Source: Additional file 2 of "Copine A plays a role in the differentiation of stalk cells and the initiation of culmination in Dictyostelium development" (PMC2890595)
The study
Copines are proteins that bind membranes when calcium is present. Dictyostelium discoideum lives as single amoebae but builds multicellular structures when starved. The authors compare cells lacking cpnA with their wild-type parent strain (NC4A2) during this development, using time-lapse imaging, cell-type markers, mixing of the two strains, and changes in calcium.

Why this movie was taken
It is the mutant half of a pair; Additional file 1 shows wild-type cells filmed the same way. Here all cells are cpnA- and express GFP from the act15 promoter, so brightness shows where cells are, not a cell type or a signal. Cells were plated in starvation buffer on a black filter at 5 × 10^7 cells/mL. Single panel, grey-scale GFP fluorescence, Leica dissecting microscope at 20× magnification, one image every 10 min for 28 h. No clock or scale bar is visible in the first and last frames.

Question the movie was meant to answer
How do starving cells without cpnA develop over about a day, and how do the timing, size, number and shape of their structures compare with wild type?

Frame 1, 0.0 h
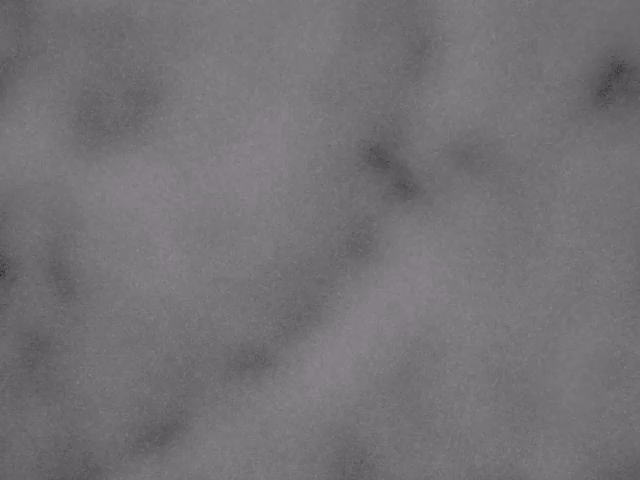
These starving Dictyostelium amoebae still form a nearly continuous lawn and have not yet built anything multicellular. GFP, driven by act15 in every cell, is spread diffusely across the filter with no streams, mounds or bright foci. The darker patches and the band running between them are probably places where the cells settled more thinly, though uneven wetting or focus could contribute. Individual cells are not resolved, so their movement and polarity cannot be judged.

In wild-type Dictyostelium, starvation stops growth and switches on the genes for cAMP signalling. Over several hours some cells begin releasing cAMP pulses; neighbours relay them and crawl toward the source, joining head to tail into streams and then mounds. Within a mound, prestalk and prespore cells differentiate and sort, a tip forms and organises a finger or migrating slug, and culmination lifts a spore mass on a stalk, all in roughly 24 h.

These cells lack copine A, a protein that binds membranes when calcium rises, so it could link calcium signals to adhesion, motility or differentiation. The movie tests which steps can proceed without it. GFP should brighten wherever cells pile up, reporting the timing, number, size and shape of structures but not cell fate.

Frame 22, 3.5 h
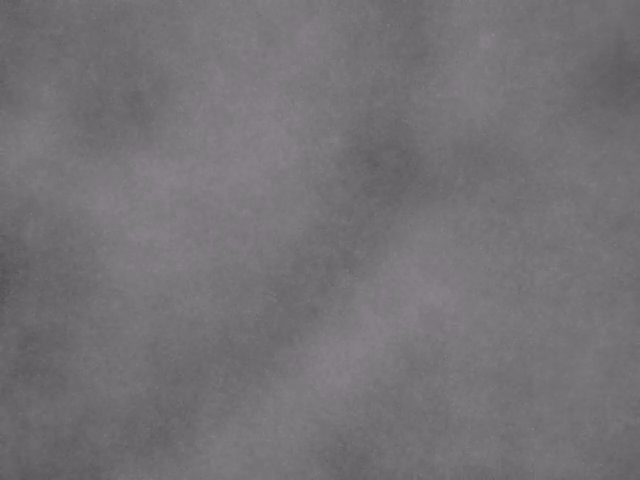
The cpnA- cells are still in the pre-aggregation phase, but the lawn has evened out. The sharp, sparsely covered gaps lose their dark cores, mostly within the first 1.2 to 1.7 h, and leave broad, shallow dips in GFP that then barely change. The likely cause is that starving amoebae crawl, without a common direction, from crowded edges into open filter. This fits the earlier reading that the dark patches were thinly settled, and suggests that basic motility survives without copine A. Passive settling of the wet lawn or slight focus drift could also soften these edges, and single cells cannot be followed.

No streams, mounds or lasting bright foci form by 3.5 h. The mutant is already behind: in the paired wild-type movie the lawn has broken into a clear mottle of clumps and troughs by this time. Cells use these hours to build up cAMP receptors, adenylyl cyclase and adhesion proteins before coordinated streaming. A slower build-up or weaker chemotaxis could explain the lag, but GFP reports cell position only and cannot tell these apart.

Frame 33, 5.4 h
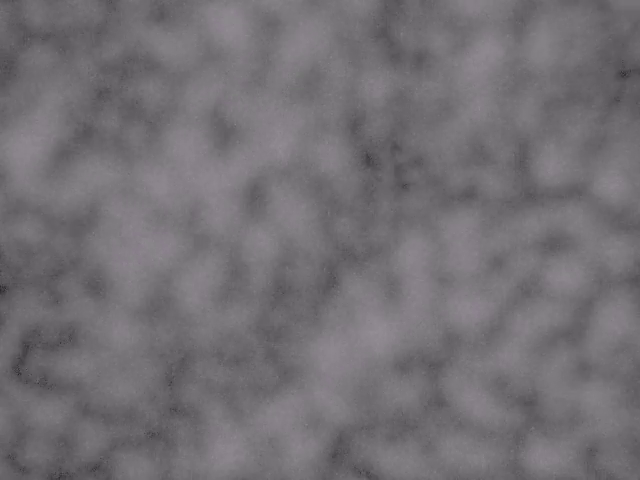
The cpnA- cells have begun to aggregate. From about 4 h the even lawn breaks up into faint thick and thin regions, and by 5.4 h it is a mottle of rounded clumps and short ridges parted by darkening troughs. GFP falls in the troughs while neighbouring patches stand out, so cells are probably moving between them rather than changing expression. The darkest, sharpest clearings open where cover was already thin, perhaps because fewer cells need to leave to expose the filter.

The clumps and troughs, including arcs around one clump, mostly keep their places as contrast grows. They are therefore lasting cell accumulations, not passing cAMP waves, which 10-min sampling would miss anyway. Relayed cAMP and chemotaxis are the likely drivers, with adhesion helping to hold cells together, so copine A seems dispensable for starting aggregation. The start is late, however: wild-type cells filmed the same way reach the same degree of patchiness about 2 h earlier and are gathered into separate masses by 5.4 h. Weaker chemotaxis is one possible reason, since cpnA- cells sense and follow cAMP gradients poorly in other assays (PMC6679068). Discrete streams and compact mounds are still absent.

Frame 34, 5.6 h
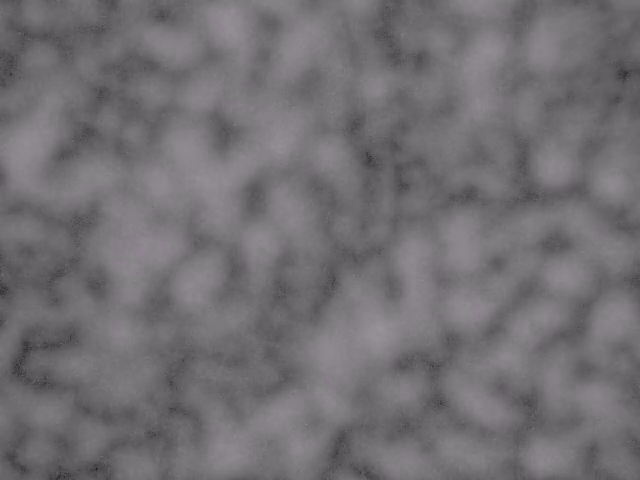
The cpnA- cells keep draining out of the same troughs into the same neighbouring clumps, so aggregation is deepening rather than reorganising. Over this single 10-min step the clearings darken and begin to link into borders around rounded or elongated clumps. The clumps barely brighten and do not visibly move, merge or split. The thinnest clearings now look grainy, perhaps because scattered stragglers or bare filter show through, although image noise in dim areas could look the same.

Chemotaxing wild-type amoebae crawl at roughly 10 µm/min, so 10 min is long enough for cells to cross several body lengths and visibly thin a trough. Clearing on several sides of many clumps suggests that each gathers cells locally, probably around many competing cAMP centres, as expected in so dense a lawn. The borders may foreshadow aggregation territories, but their final number and size are not yet set. Neither long streams nor compact mounds have formed.

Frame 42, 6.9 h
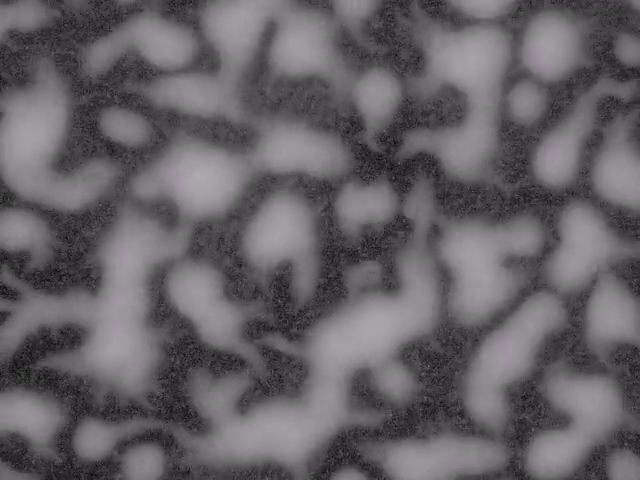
The cpnA- cells have moved into full aggregation, breaking the lawn into separate masses in little over an hour. The troughs link into a network by about 6.1 h, then widen into nearly bare filter by 6.7 h; change slows afterward. The masses brighten modestly as they narrow, so cells are probably piling up inward rather than losing GFP.

Many masses now carry tapering arms, short streams in which cells probably follow relayed cAMP while holding together by adhesion. Long streams are unnecessary in so dense a lawn, because most cells start near a centre. The large branched masses may contain several competing centres.

Some troughs did not become lasting territory borders: between 6.4 and 6.7 h, neighbouring ridges fuse into one block and a round clump joins its neighbour, while other bridges break. Copine A is thus not required for streaming or gathering. Few masses are compact and round, and no tips are visible.

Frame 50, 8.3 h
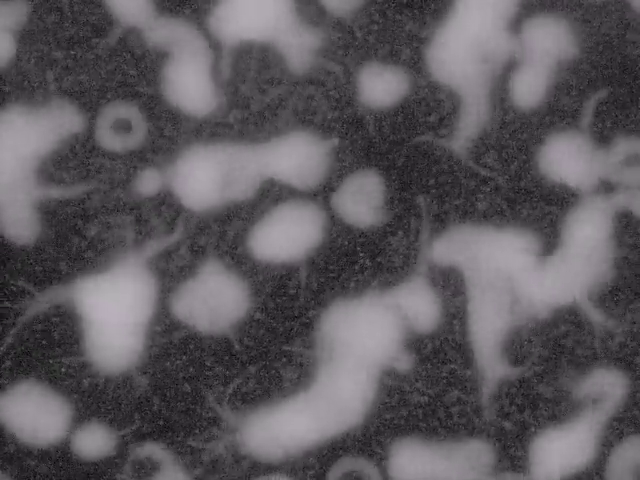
The cpnA- cells are consolidating, with masses pulling in their streams and fusing into fewer, larger aggregates. Arms shorten or thin into threads, probably as chemotaxing cells reach the masses faster than new cells join the tails. Fusion also continues: two neighbours join by 7.4 h, another pair makes contact around 7.6 to 7.8 h, and by 8.1 h both composites form one branched body. Shared cAMP signals may draw neighbours together and adhesion keep them joined. Territory size is therefore set partly by merging, not only by the initial local gathering.

Some small rounded aggregates open into rings. One is still filled at 7.8 h but has a nearly bare centre by 8.1 h, so cells have left its middle. In other Dictyostelium aggregates, cells circle within mounds, sometimes around a hollow core, as cAMP waves rotate. That is a plausible cause, but circling is not resolved here. The paired wild-type movie shows only one faint loop beside a mound at the matching stage, so hollowing may be commoner without copine A, though one field of each strain cannot prove it. Tips are still not evident.

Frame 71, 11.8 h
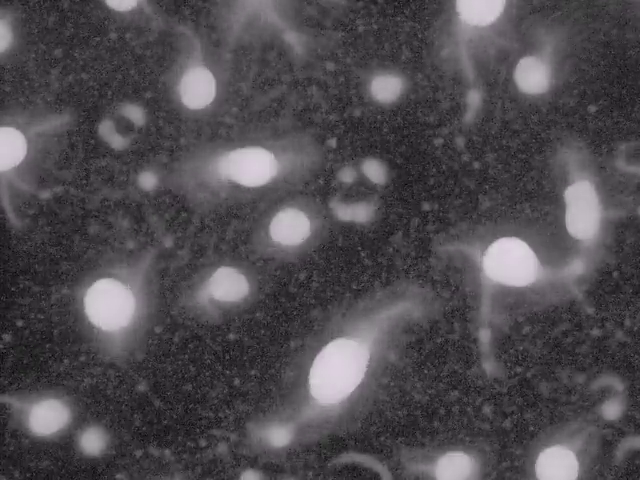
The cpnA- cells are compacting into tight mounds. Loose aggregates contract slowly until about 10 h, then quickly: by 11.1 h many have dense cores, and by 11.8 h most are round or oval. GFP brightens as each mound narrows, mainly because cells stack into a thicker mass, though rising act15 expression could add to it. Stronger cell-cell adhesion, continued chemotaxis inward and cortical contraction probably drive this. Faint skirts along the old arms suggest stragglers, although glow from tall mounds contributes.

Fusion does not fix mound number: the two-lobed aggregate becomes one mound, but the large branched body resolves into two, probably around separate centres. Another filled aggregate opens into a ring by 9.4 h, widens, then beads into small clumps by 11.8 h, as if several local centres divided its cells. A neighbour opens only briefly and collapses into one mound, so hollowing is reversible. Copine A is not required for mound formation; tips are not yet clear.

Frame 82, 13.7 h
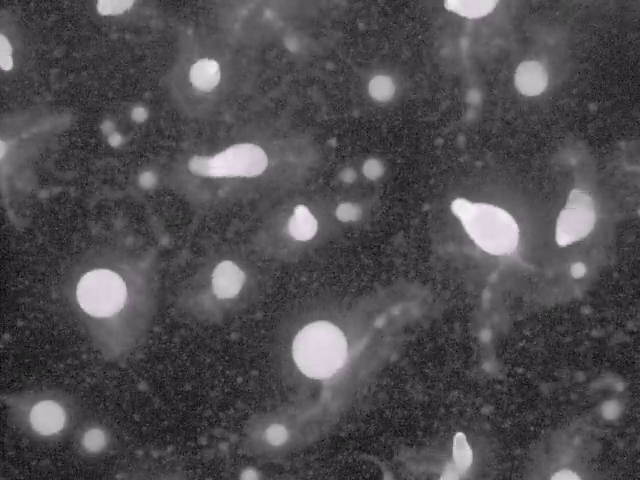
The cpnA- mounds are now forming tips and beginning to elongate, so copine A is not required for a mound to polarise. The first tips are clear by about 12.8 h, then others follow asynchronously. One rounded mound shows a bright apical spot from 12.5 h, bulges by 13.3 h, and within about 20 min extends into a finger lying toward one side. In other Dictyostelium work, prestalk cells sort to the tip, whose cAMP signals guide the cells behind. That is probably happening here, but act15-driven GFP cannot show cell fate. Even a small mound makes a tip, while the largest stays round, so size alone does not set timing; a tip pointing straight up could be hidden.

Tipped structures shift off their old bases, leaving faint skirts behind, which supports real stragglers over glow. Abandoned streams bead into tiny clumps, and ring fragments round into separate small aggregates, probably through local adhesion and signalling.

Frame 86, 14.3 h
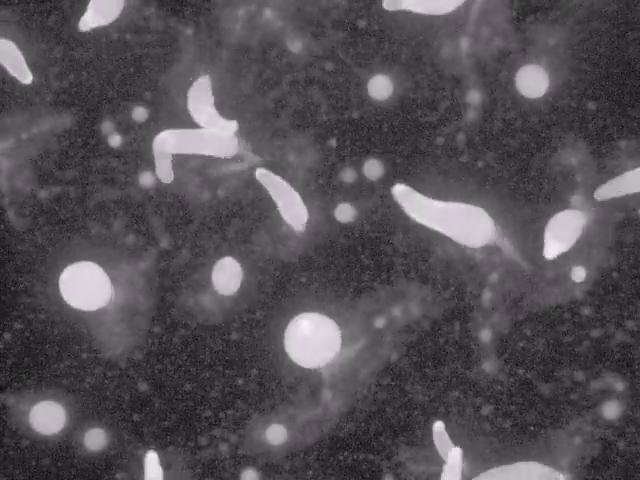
The cpnA- fingers are becoming migrating slugs, so copine A is not required for a tip to lead coordinated movement. The first long finger stretches by 13.8 h, then its tip turns sharply by 14.0 h. After that the bend stays in place while the front segment lengthens and the rear advances, so body cells are following the tip's path around the corner. In other slugs, cAMP waves from the tip guide the cells behind, and adhesion and a slime sheath hold them together; that probably applies here. Faint tails behind the slugs suggest shed cells and sheath.

A round mound becomes a curved slug within about 30 min and by 14.3 h touches or crosses the first slug's rear; fusion is not shown. Slugs head in different directions, giving no sign of a shared cue. The largest mounds still lag, though one shows a bright spot that could be an upward-pointing tip. The smallest aggregates stay round and stationary, perhaps with too few cells to form a slug.

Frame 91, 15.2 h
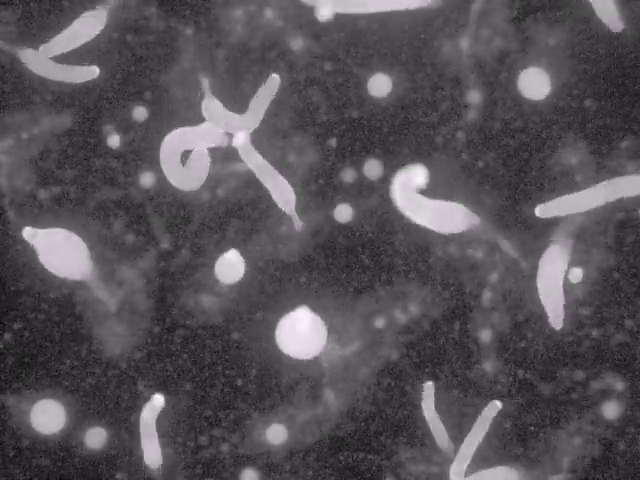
The cpnA- slugs are now migrating under separate tips, and the lagging large mounds are joining them. The first slug's tip steers in a steady curve until by 15.2 h it meets its own body, while the rear follows. Without a strong light or heat cue, a slug probably drifts to whichever side its tip favours. The large slug's front also hooks, and its bright end suggests a lifted or folded tip.

The second slug's tip turns past the first slug and leads its narrowing rear onward. This supports crossing over fusion, although they remain in contact. A third slug reaches the junction at about 15.0 h, and its fate there is unresolved.

One large mound grows a nipple-like tip by 14.7 h, then slides off its base trailing cells or sheath. The largest mound's bright spot becomes a protruding tip by 15.2 h, supporting an earlier upward-pointing tip. A smaller oval mound also tips, so size alone does not explain the asynchrony. The smallest aggregates remain stationary.

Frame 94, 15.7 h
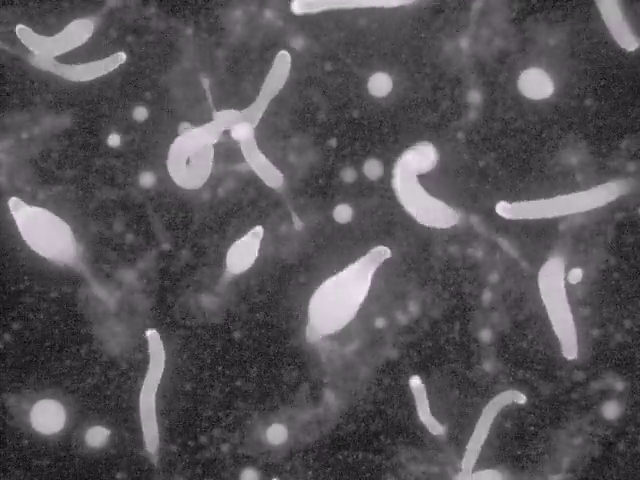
The largest cpnA- mound has become a migrating structure within about 30 min, so its late start was not a failure to polarise. Its tip first extends as a narrow finger by 15.3 h while the body is still round; the body then tapers behind it and draws off its base, leaving a pinched rear. This order suggests that the tip organises the cells behind it, probably through cAMP signalling and coordinated motility.

Slugs also lift and lower their fronts. The hooked large slug folds into a compact blob by 15.5 h, then re-extends by 15.7 h. A short slug with a bright end lengthens abruptly between 15.3 and 15.5 h, probably because an upright front lay down rather than grew.

At the junction, two rears advance, leaving thin threads that are probably collapsed sheath with stragglers. The coiled slug's loop tightens, and a small bump beyond it may be its tip passing its own body. One small aggregate now looks pointed, so low cell number may only delay tipping; other round aggregates remain still.

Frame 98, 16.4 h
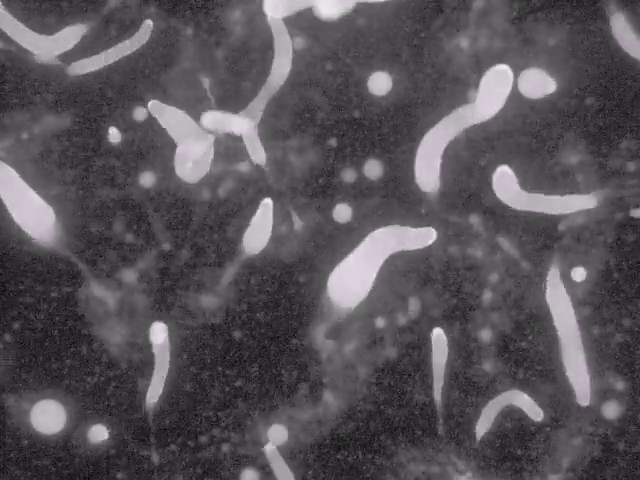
The cpnA- structures are now mostly migrating slugs, each moving as an independent unit. At the junction, the coiled slug's tip emerges past its own body by about 15.9 h and extends away, confirming that the earlier bump was its tip. The second slug draws most of its rear clear, and the third sends its front across the junction in a new direction. Each keeps its own tip and course, so they probably crossed without fusing, perhaps because separate sheaths limited mixing.

Fronts lift and lower repeatedly. The hooked large slug's end shines at 15.9 h, when seen nearly end-on, then lies down by 16.0 h; its tip nearly stalls while the rear catches up. Another slug shortens behind a raised tip, which could be exploration or early commitment to culmination; no stalk or spore head is visible.

The largest structure's neck widens as body cells follow its turning tip. One round aggregate becomes pointed, while others remain still.

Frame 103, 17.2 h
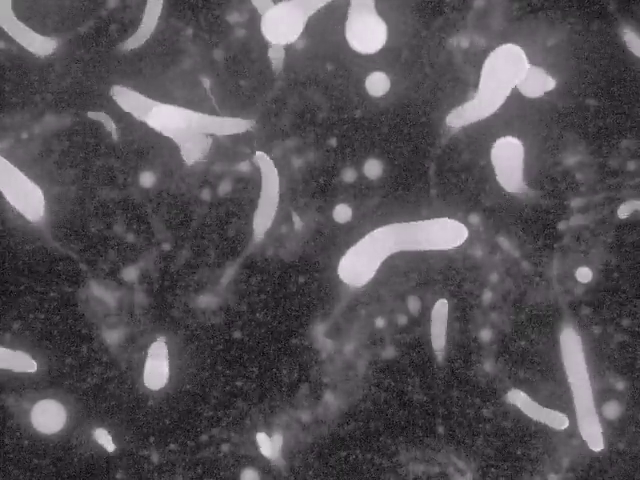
The cpnA- slugs are still migrating, and body length changes rapidly as fronts and rears move at different speeds. The largest slug's narrow neck fills until its body is almost an even cylinder, probably because cells move up behind its slowly advancing tip. Two other large slugs do the opposite: their rears catch up with nearly stalled fronts, leaving one swollen in front and the other a teardrop. That could be a pause, a lifted front or preparation to culminate; no stalk is visible. The swollen front has also met a separate small, pointed aggregate, and by 17.2 h presses over its edge; the aggregate is still dimmer with a clear boundary, so they have not visibly fused.

A smaller slug contracts to a blob by 16.9 h, then re-extends toward its former rear, probably as a raised front folds back.

One slug pulls clear of the junction, its front running under or into a large body at the field edge, while another comes to lie over its neighbour, so fusion of that pair is now possible.

Two tiny aggregates elongate, one visibly shifting as a slender body. This weakens my suggestion that the smallest had too few cells to make slugs, though several remain round.

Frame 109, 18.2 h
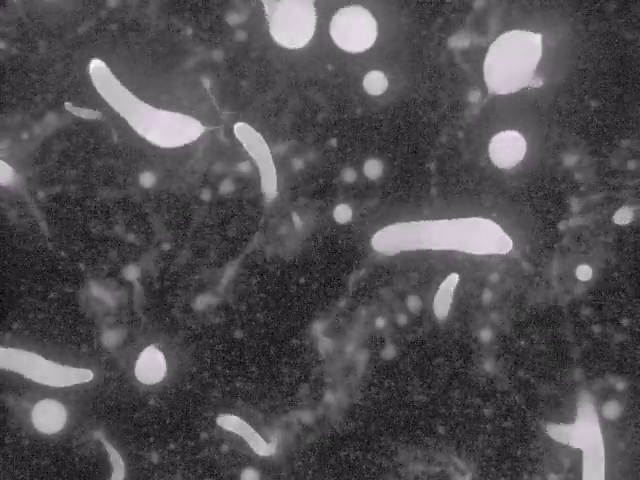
The cpnA- population is splitting between continued migration and rounding up. Several slugs stop advancing and draw their rears in: the teardrop near the front-swollen slug becomes a ball by 18.0 h, a large neighbour follows, and a short one becomes a squat body with a small peak. The front-swollen slug takes in the small pointed aggregate it had met: the boundary between them vanishes by 17.4 h, and by 18.2 h they are one rounded mass with a new nipple, while the aggregate's own point has shrunk to a bump. The slug probably absorbed it and kept a single dominant tip. The rounding strengthens the case for early culmination, when wild-type slugs round up beneath an upright tip, but no stalk is visible and an upright slug seen end-on would look similar.

At the junction, the overlapping bodies resolve into one smooth slug with one leading end and a trailing thread. No second slug leaves, so this pair probably fused, unlike the crossings inferred earlier. A smaller slug drives into another's flank around 17.7 h and shortens there without emerging, perhaps merging too.

The largest slug keeps advancing as its bent rear straightens and its front broadens. Tiny slugs also still crawl, while several small round aggregates stay put.

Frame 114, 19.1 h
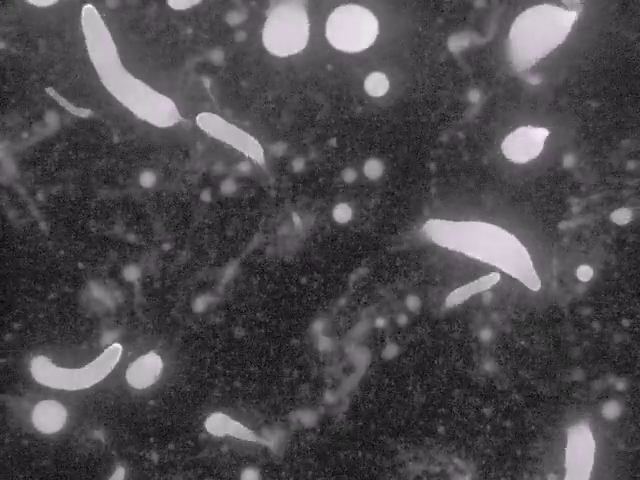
The cpnA- structures are still mostly migrating, and some that had rounded up are pointing out again, so rounding was not a one-way commitment to culmination. One ball stays compact until 18.9 h, then has a side-pointing tip by 19.1 h. This is too fast for much regrowth, so an upright tip probably swung down. The mass with the nipple-like point stretches into a teardrop and draws off its base. Together these weaken my case for early culmination; two large bodies nearby stay rounded, with no stalk visible.

Other slugs keep steering by their tips. The largest bends its front while its rear narrows and catches up, and a slug that enters the field curls into a crescent. The side lobe of another slug disappears into its body by about 18.6 h, with nothing emerging, which supports fusion. A smaller slug bunches its cells into a swollen front over a thin rear. Many small round aggregates remain stationary.

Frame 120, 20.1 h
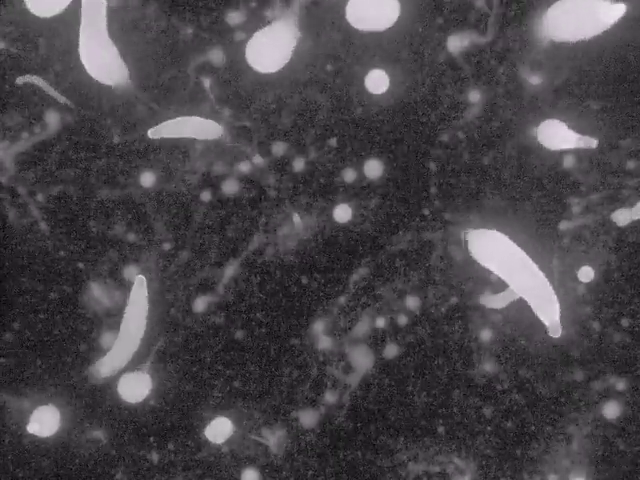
The cpnA- slugs are still migrating, while smaller ones switch in and out of a rounded state. The side-tipped ball pushes out a narrow nose that lengthens throughout as its body shrinks, so body cells are probably feeding into it. The nose is dimmer with a sharp boundary, perhaps because it is thinner or because its prestalk cells carry less GFP; no stalk is evident. Meanwhile the swollen-front slug draws in its rear and becomes a ball by 19.4 h, leaving a thread. A round aggregate that had sat still since the mound stage now gains an off-centre bright spot, probably its first tip, so some stationary aggregates were very late rather than unable to polarise.

The two large rounded bodies also shift, one into a teardrop, which further weakens early culmination. The crescent slug straightens as its tip turns and its rear follows.

The largest slug advances behind a small, knobbed tip. A small slug enters its flank by 19.4 h, and its exposed rear then shortens without anything emerging, so it is fusing or being overridden. Many small aggregates stay put.

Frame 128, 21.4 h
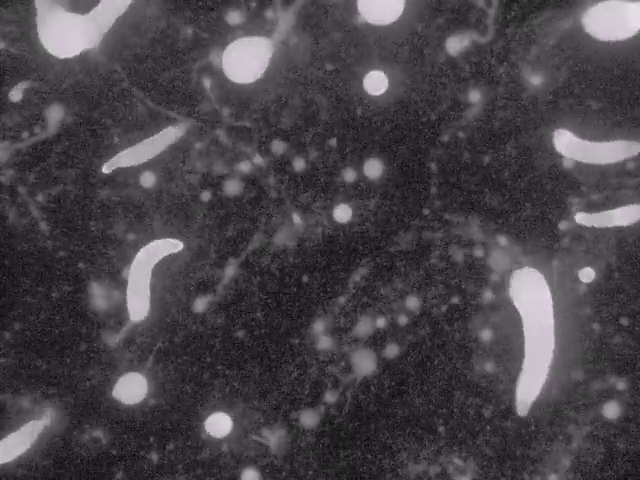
The cpnA- structures are still migrating at 21.4 h, and more of the rounded ones are crawling rather than culminating. The late aggregate's off-centre bright spot was indeed a tip: it points outward by 20.6 h and leads a tapered slug toward the field edge by 21.3 h. This aggregate tipped nearly 7 h after the first mounds did, which shows how asynchronous tip formation is here. The narrow-nosed body also becomes a full slug, filling most quickly between 20.9 and 21.3 h. Its nose brightens as it thickens, so its earlier dimness probably reflected thinness more than low GFP in prestalk cells.

The largest slug bends behind its turning tip and moves off its old position. The small slug's exposed rear is gone by 21.3 h, with none emerging on the far side, favouring incorporation, although faint clumps left behind could include overridden cells. Two other large bodies touch by 20.9 h and form a continuous V by 21.3 h; saturated GFP could hide a boundary, so fusion is unproven.

Several balls remain still and no stalks are visible. In the paired wild-type movie, stalked spore heads are already common by this time, seen from the same viewpoint, so the mutant is clearly late to culminate.

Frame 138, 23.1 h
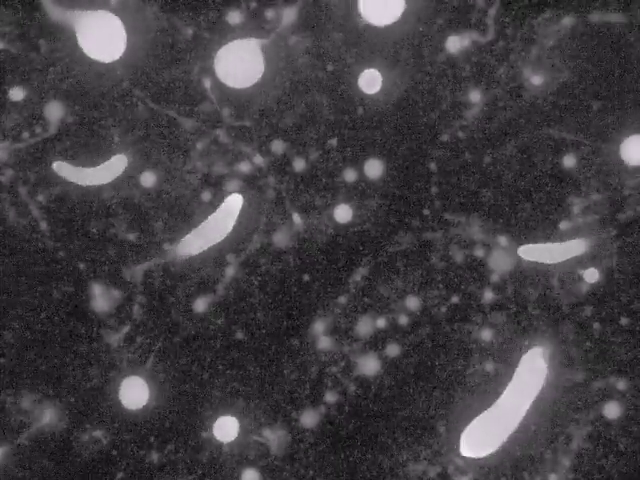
At 23.1 h the cpnA- structures are still a mixture of migrating slugs and compact, rounded bodies. The largest slug advances throughout, and its pointed front fills into a broad, blunt end while its rear catches up, so body cells are probably pressing up behind the slower tip. Another slug straightens around its tip's earlier turn and draws away from a thin trail, probably sheath and stragglers. A smaller one bends into a crescent as its front turns. None shows a shared heading.

The V's second arm is drawn in by about 22.3 h, leaving one smooth teardrop with a single tail. This makes fusion much more likely, although both arms reached beyond the field edge.

That body, the neighbouring teardrop and a slug contracting at the field edge all round up. This could be early culmination, but earlier balls resumed crawling. Some stationary balls shrink or narrow slightly, as upright structures seen from above might, yet no stalk or lifted spore mass is evident.

